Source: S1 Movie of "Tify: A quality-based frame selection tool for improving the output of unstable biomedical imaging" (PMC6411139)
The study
The authors wrote software that gives each frame a quality score, using regression of image statistics on scores from human users. It was tested on fluorescence intravital recordings of the beating heart in anaesthetised, ventilated C57BL/6 mice, held with a 3D-printed stabiliser. Neutrophils were labelled with PE-conjugated anti-Gr-1; vascular contrast agents may also have been given. Spinning disk confocal, 30 ms exposure.

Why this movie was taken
To give example outputs of frame windowing, which splits a stack into consecutive windows of n frames and keeps only the highest-scoring frame of each. Four labelled greyscale panels from one input: top left, original (no windowing); top right, window 2; bottom left, window 4; bottom right, window 10. All play at the same frame rate without time stretching, so panels are not synchronised in real time; larger-window panels loop. No clock or scale bar. The paper does not state the tissue or labels for this particular clip; heart and anti-Gr-1 are inferred from its methods.

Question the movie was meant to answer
How does the displayed sequence compare between the original and the different window sizes, in frame quality, position and continuity?

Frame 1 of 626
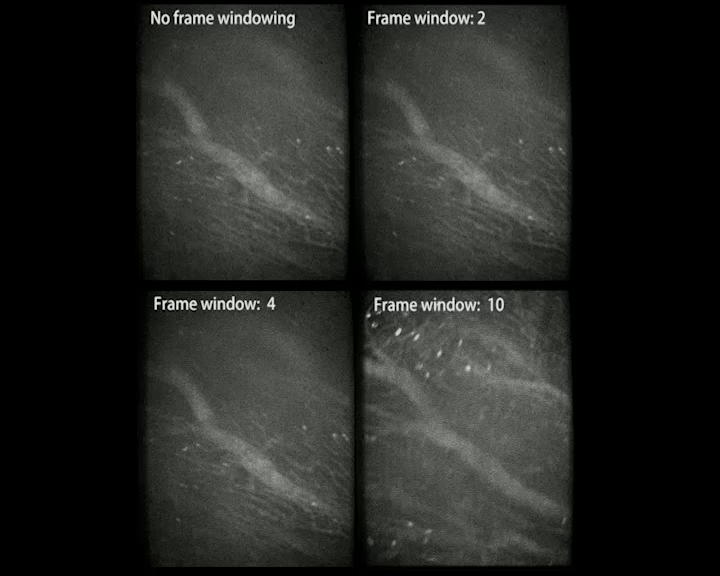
The tissue is probably the outer wall of a beating mouse heart, judging from the paper's methods. A broad vessel, likely a coronary vein or artery just under the epicardium, crosses finer, roughly parallel streaks that fit capillaries running between cardiomyocytes. The vessel's diffuse signal suggests a contrast agent in the plasma, while the compact bright spots are probably Gr-1-labelled neutrophils, although anti-Gr-1 can also mark some monocytes. One spot lies over the vessel and others lie in the surrounding muscle; a still frame cannot say whether they are flowing, adherent or outside the vessels.

Each contraction shortens and twists the myocardium, and each ventilator breath shifts the whole heart, so the tissue moves sideways and through the thin confocal plane. An anaesthetised mouse heart typically beats every 100–150 ms, only a few 30 ms exposures. The test is whether keeping the best frame per window selects steadier, sharper phases of this motion.

The original, window-2 and window-4 panels show nearly the same tissue position. In window 10 the wall sits differently: the vessel is displaced, a second vessel appears, and more bright cells are visible. That probably reflects another motion phase or depth, not newly recruited neutrophils.

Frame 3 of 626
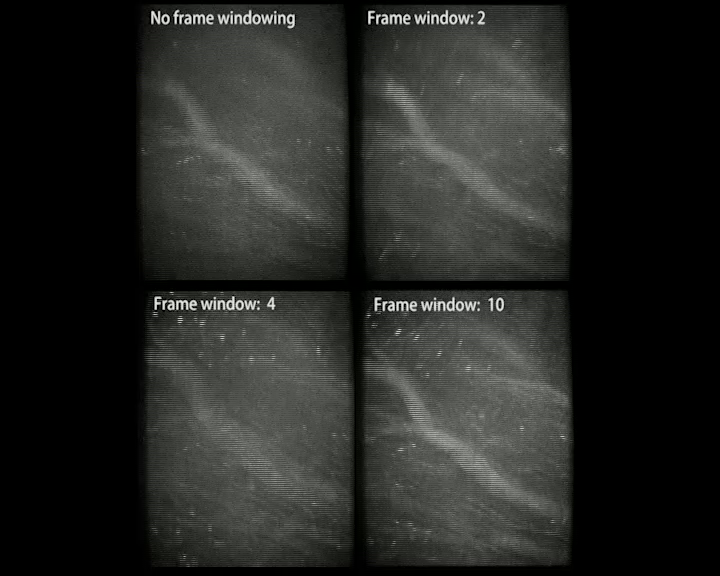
The heart wall is moving through its beat, carrying the same vessels and cells across and probably through the confocal plane. In the original panel the main vessel stays nearly in place, but the fine capillary-like streaks and the bright cell over the vessel fade, which fits a small shift in depth better than vessel constriction or cell departure within so short an interval. The windowed panels skip further along the motion: a second vessel comes into view with window 2, and with window 4 a cluster of bright cells appears beside the displaced main vessel.

That arrangement closely matches the one window 10 showed first, which supports the earlier reading that it was another motion phase or depth, not recruitment. Window 10 now shows a brighter, more sharply bent vessel and additional cells. Interlacing mixes two moments here, so doubled vessel edges and cells that seem to stay put cannot be taken as dilation or adhesion. No steadier sequence is evident yet.

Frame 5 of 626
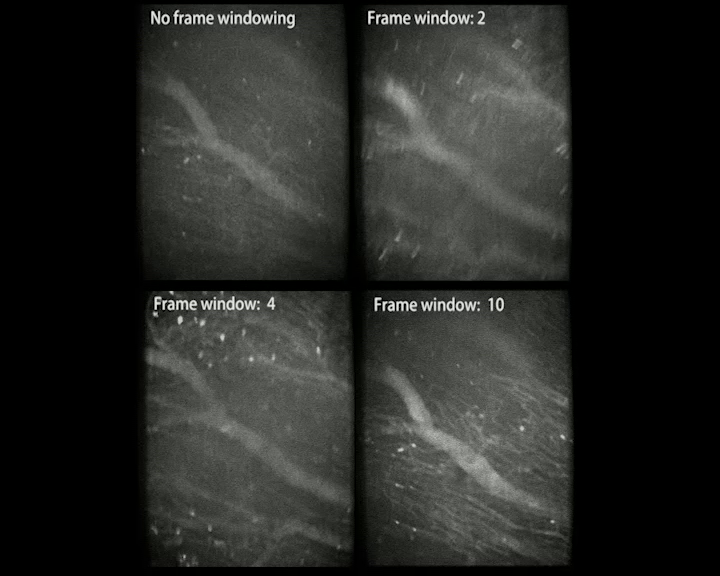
The heart wall is caught at different points of its motion, and how fast it moves during an exposure decides what can be resolved. With window 2, bright cells are drawn into short, mostly parallel streaks that cross the main vessel's direction. Whole-tissue motion within one exposure explains this better than neutrophils flowing along vessels. With window 4, many similar cells are compact, and a side branch and another vessel near the lower edge are visible, so the wall was probably slower there.

Window 10 has returned to nearly the original panel's vessel position, with matching bright cells beside the vessel. The fine, parallel capillary-like network is now much clearer, probably because this layer is in focus and nearly still. The second vessel and upper cells it showed earlier are gone, again fitting a change of position or depth rather than cell departure. Window 10 gains sharpness here, but its tissue position still jumps; window 2 has not excluded fast motion.

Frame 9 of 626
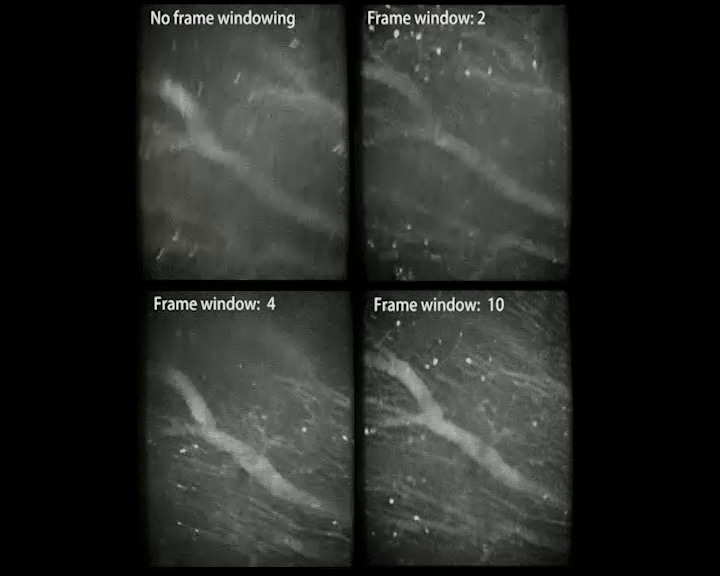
The heart wall briefly carries the imaged layer almost entirely out of focus. In the original panel the main vessel and the bright cells vanish, then return in the next displayed image as a blurred vessel with streaked cells. A loss and recovery of perfusion would not remove the cells too, so contraction or a breath probably pushed the tissue through the thin focal plane.

That streaked image is the one window 2 showed earlier, so window 2 probably kept it because its partner was the nearly blank one. The best of two exposures can still fall during fast motion. Window 2 now repeats window 4's earlier cell-rich view, and window 4 repeats window 10's earlier view with its capillary-like streaks. These exact matches confirm that differences between panels reflect sampling of the same motion, not recruitment.

Window 10 shows a well-defined vessel, side branch and compact cells, as expected when the wall is slow. Its last step is a small shift, but window 4 still jumps between motion phases.

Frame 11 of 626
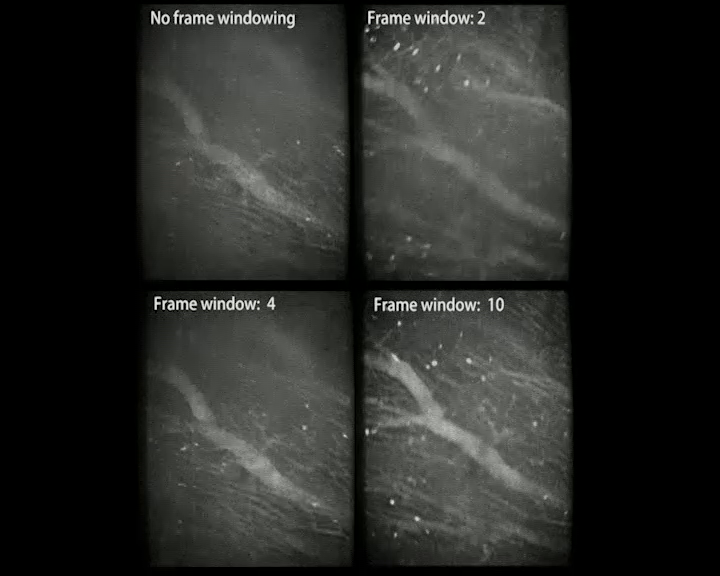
The heart wall swings back through its motion: in the original panel, the main vessel, the fine capillary-like streaks and a compact bright cell over the vessel's lower part reappear, much as in the opening view. The cells that were drawn into streaks are gone, and those now in view are compact, so this phase is probably slower. Return of the same landmarks fits cyclic motion rather than vascular change.

Window 4 now shows nearly this same phase, in a smaller step than before. Window 2 remains in the cell-rich phase, but its main vessel is softer and shifted while the second vessel brightens, probably from a tilt or depth change.

Window 10 barely moves: the vessel, side branch and most cells keep their relative positions. Cells carried in fast flow should not do this across separate selected exposures, so many are probably adherent, lodged or extravascular. A bright spot newly visible at the upper vessel could be a passing cell or one entering focus.

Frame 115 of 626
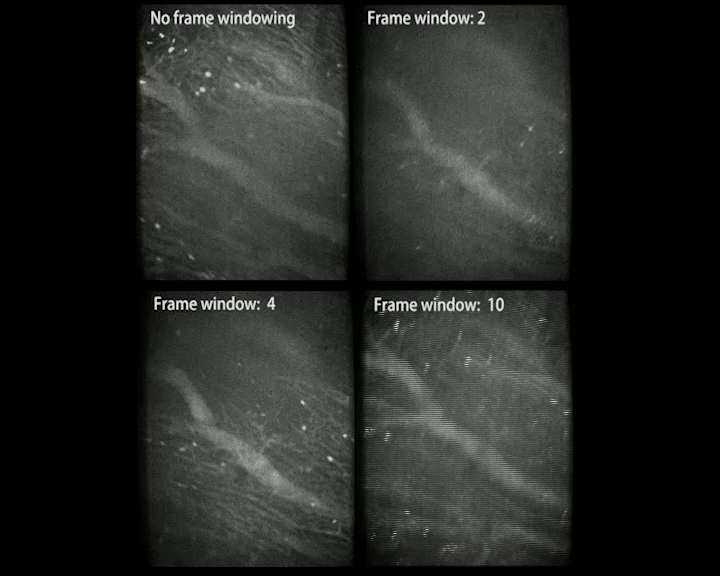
The heart wall is still cycling through the same positions, and two rhythms show: similar views recur about every 4 images and most closely every 16. If these are consecutive 30 ms exposures, that suggests a beat near 120 ms and a breath near 0.5 s, close to the 130 breaths per minute used in similar mouse heart imaging (PMC6803816). The original panel swings within a few exposures from a sharp main vessel with its side branch, through a blurred phase, to the present view, where the second vessel and its bright cell cluster are focused and the main vessel is faint. The vessels return at similar calibre, so motion through the focal plane explains the fading better than constriction.

A bright streak lay along the axis of the upper main vessel at frame 107. It was absent from the image before and gone within a few images, while cells beside the vessel stayed compact. That fits a labelled cell carried by flow, probably a neutrophil, and supports the earlier idea of a passing cell.

Window 2 is dim here and was nearly blank at 101, so both exposures of a pair can miss the layer. Window 4 is usually sharp but alternates between wall positions. Window 10, already replaying its loop, stays in focus yet has just moved between branched-vessel, capillary and second-vessel views.

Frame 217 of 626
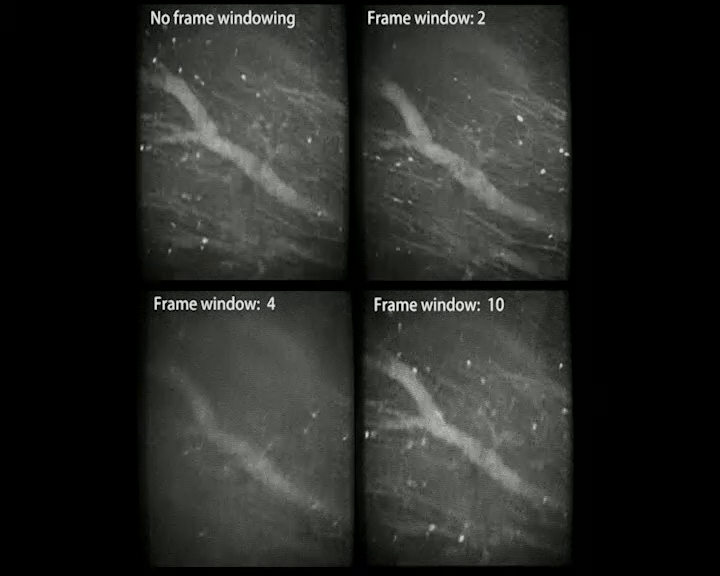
The heart wall keeps cycling through the same positions, with no lasting change in its vessels: the main vessel and its side branch return at similar calibre. In the original panel the whole layer fades out, including every cell, then the main vessel returns faint and sharpens until its branch and compact cells are clear. Motion through the focal plane still explains this better than interrupted perfusion.

Most bright cells beside the branched vessel hold the same places relative to it, in the original and in window 10, which sample different moments. That supports adherent, lodged or extravascular cells, probably neutrophils. Others move. One among the muscle fibres below the side branch drifts about one main-vessel width parallel to the capillary-like streaks, as a neutrophil squeezing slowly through a capillary would. Another crosses the upper main vessel as an axial streak for one image (177), which fits fast flow.

Window 4 now keeps a dim, blurred vessel, so probably the wall can stay out of focus or moving for a whole four-exposure window. Window 10 stays sharp and mostly near the branched-vessel phase, likely because its longer window reaches a slow phase, but it still jumps briefly to other views.

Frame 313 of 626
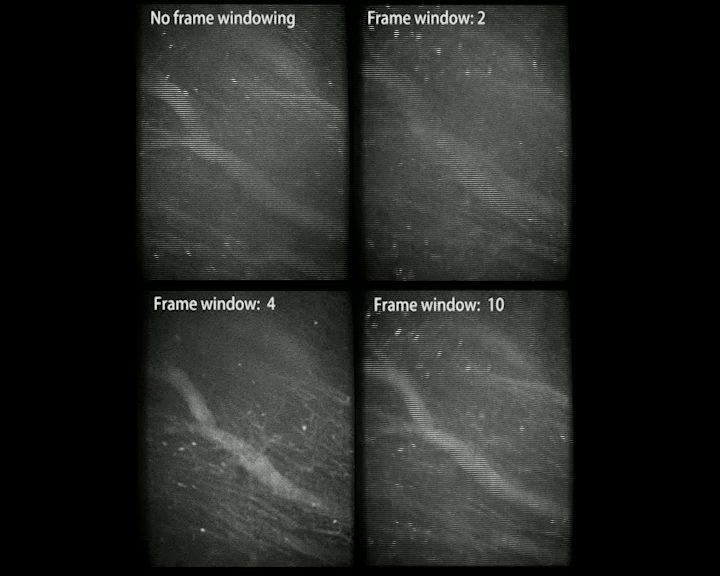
The heart wall is still cycling through the same depths and positions, with no lasting change in vessel calibre or clear build-up of cells. The original panel passes from a sharp branched vessel with compact cells to a nearly blank view, then regains the main vessel, its branch and the second vessel within a few exposures. Perfusion probably continues throughout, since vessels and cells fade together.

Bright cells at the upper main vessel are moving along it. One slides down its edge toward the branch by nearly two vessel widths between frames 257 and 295, about 0.45 s if exposures are consecutive, and a second starts the same path by 305. Nearby cells keep their places meanwhile, so this is not wall motion. Neutrophils rolling along the wall would look like this, but so would slow flow in a small parallel vessel. The cell among the fibres below also drifts further along its capillary-like line.

Window 4 now resolves the capillary-like network between probable cardiomyocytes while the side branch is weak, so this phase probably samples a different depth or tilt. Window 10 is replaying its loop and moves between branched-vessel, capillary and second-vessel phases. Longer windows tend to exclude blurred phases, but several phases can be sharp, so quality alone does not hold the wall at one position. Interlacing explains the doubled cells now.

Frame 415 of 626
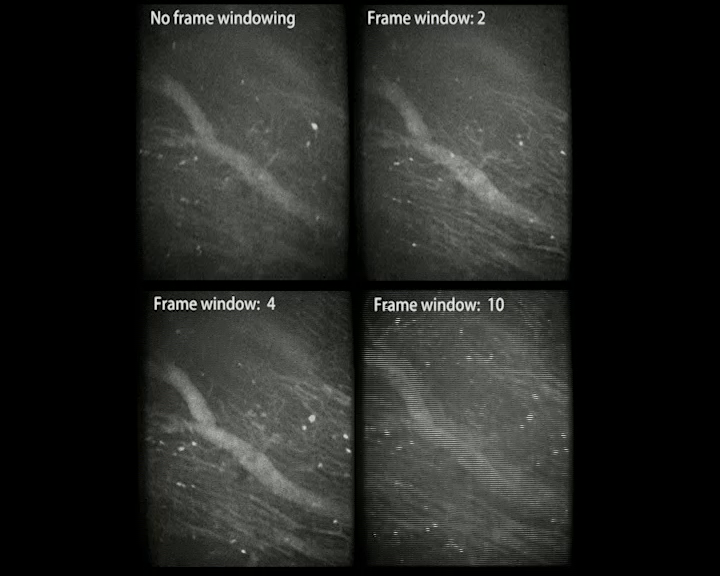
The heart wall still cycles through the same depths with no lasting vascular change: the main vessel, its side branch and the capillary-like network between probable cardiomyocytes return at similar calibre and spacing. In the original panel the layer blanks out completely, then the main vessel returns faintly and the fine network and compact cells sharpen, which again fits motion through the focal plane.

Two labelled cells arrive in the original. A large bright cell or small cluster enters beside the capillary network around frame 371–381 and travels about two main-vessel widths past a small fixed cell by 401–411, so it is in transit, not yet lodged. A second appears beside the side branch at 381, shifts slightly and then keeps its place, as a neutrophil arresting would. The pair drifting below among the fibres also slows almost to a stop, perhaps held up in a capillary.

Window 4 shows the large cell at nearly the same source moment; its view near 313 lacked it because that came from another time in the recording. Window 2's blank near 407 is a replay of the one at 101, so it adds no new event. Window 4 mostly holds the capillary phase but jumps briefly to the second-vessel view, and window 10 alternates between branched-vessel and capillary phases.

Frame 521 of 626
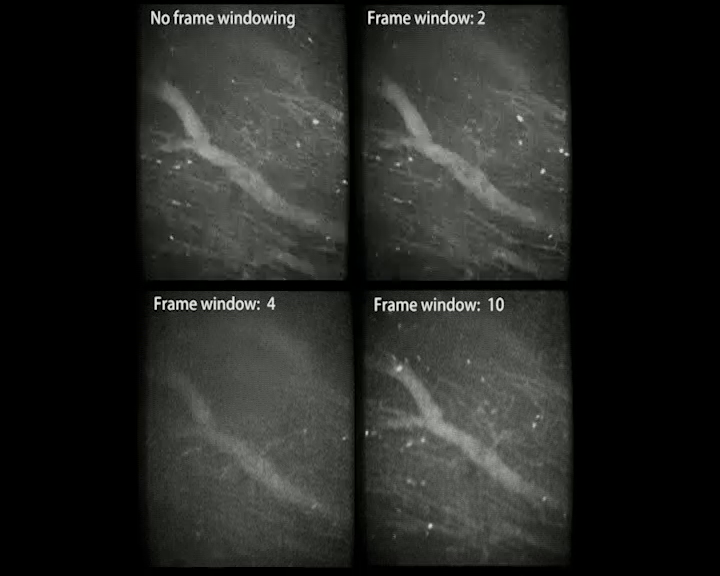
The heart wall is still cycling through the same depths, and its vessels show no lasting change. The main vessel and its side branch return at similar calibre, and a further vessel near the lower edge comes into focus in the original and window-2 panels.

The large bright cell pauses beside the capillary network. In the original it holds its place within about a quarter of a main-vessel width from roughly frame 427 to 481, about 0.7 s if exposures are consecutive, then moves on by about one and a half vessel widths toward the field's edge by 521. A pause followed by release fits a neutrophil or small cluster briefly held in a small vessel, not a firmly lodged one. The cell that arrived beside the side branch stays in place, so cells here differ in how long they are retained.

In windows 4 and 10, the upper main vessel briefly held a bright streak along its axis while cells outside it stayed compact. Whole-tissue motion should smear them all, so this was probably a labelled cell carried by blood flow. Both panels are replaying the single event the original showed at 177, so this is one passing cell.

Window 4's dim, defocused vessel is also a replay, of its view near 207; four exposures do not guarantee a sharp phase. Window 10 mostly holds the branched-vessel phase here, while window 2 still jumps between positions.

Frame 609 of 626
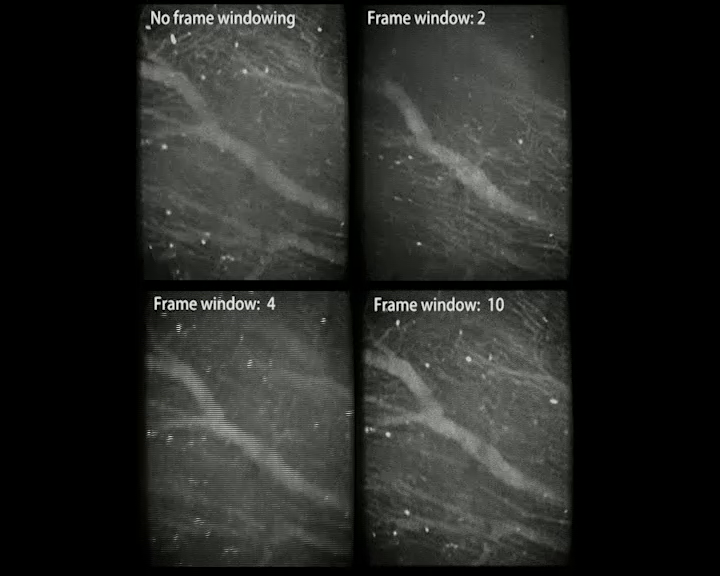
The heart wall is still cycling, and its curvature or tilt now shows. In the original panel the main vessel nearly fades while the second vessel and cells near the field's edges stay visible, so only part of the wall leaves the focal plane. A uniform depth shift would dim everything together, so my earlier picture of the whole layer fading does not fit every cycle. Cells and fine texture also smear in one direction across the main vessel, a sign of fast wall motion. Within a few exposures the vessel returns at similar calibre, with no lasting change.

The large bright cell reaches the edge of the field between about 535 and 561 and is absent at 609, so it passed through. The spot near the second vessel in windows 4 and 10 is probably this cell at earlier moments. The cell beside the side branch is still in place, and another drifts among the fibres along the line an earlier cell took, which suggests successive neutrophils using one capillary.

Window 2 still keeps partly dim images. Window 10 jumps from the capillary phase but then holds the branched- and second-vessel views for several exposures, with compact cells. Longer windows probably favour slow, in-focus phases, at the cost of intermediate motion and any cell movement within it.

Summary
The moving tissue is probably the outer wall of a beating, ventilated mouse heart. Contraction and breathing carry a large vessel, fine capillary-like streaks and bright cells, probably neutrophils, sideways and through the focal plane. At frame 1 the original shows the main vessel with fine streaks. By frame 9 the wall is blurred and cells are smeared, at 115 the second vessel is in focus, and at 609 the branched vessel is clear again. Vessel calibre shows no lasting change, and cells do not clearly accumulate. Once wall motion is removed, at least 15 bright spots keep their places to about a tenth of a main-vessel width, while a few cells travel.

Each source image is held for about 2.5 video frames, so the original has about 244 images, about 7 s if 30 ms exposures were continuous. Views recur about every 4 and, most closely, every 16 images. On that assumption the beat is near 120 ms and the breath near 0.5 s, close to the 130 breaths per minute used in similar work (PMC6803816). Windows 2, 4 and 10 repeat about every 306, 157 and 62 frames; later passes are replay, not new evidence.

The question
Largely answered for this clip. Nearly featureless images make up about 18% of displayed frames in the original, 6% in window 2 and none in windows 4 and 10. Window 2 still goes blank (101, replayed at 407). Window 4 spans about one beat, so it can usually reach a slow phase, but sometimes keeps a soft vessel (207, replayed at 521). Window 10 is always in focus, yet moves between branched-vessel, capillary and second-vessel phases. Its median step is about 0.3 main-vessel widths, against 0.4 for window 4, with some jumps of most of a width in both. Probably several phases are sharp and breathing shifts which is chosen. Longer windows improve quality but lose continuity and do not fix position. No scores are shown.

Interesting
A bright cell appears beside the side branch at frame 381 of the original and stays to 609, about 2.7 s if continuous. The site was dark in earlier focused views, so this is probably a neutrophil arresting (moderate confidence). It is too short to meet a 30 s adhesion criterion used in such hearts (PMC6803816); a longer gated recording with a Ly6G label would test it.

A large bright cell or cluster enters beside the capillaries around 371–381, pauses about 0.7 s (427–481), then reaches the field's edge by about 535–561. It probably passed through a small vessel, briefly held (moderate to high confidence for the movement, low for the cause). Others slide down the main vessel's edge (257–311) or drift along a capillary-like line below the branch; an endothelial label would show whether they roll, crawl or squeeze through.

Streaks or spots in the upper main vessel last only about one to a few images (45, 107, 177, 227), so they are probably cells in fast flow; those seen in windows 4 and 10 around 515 replay the one at 177. Faster imaging with a plasma dye could measure their speed.

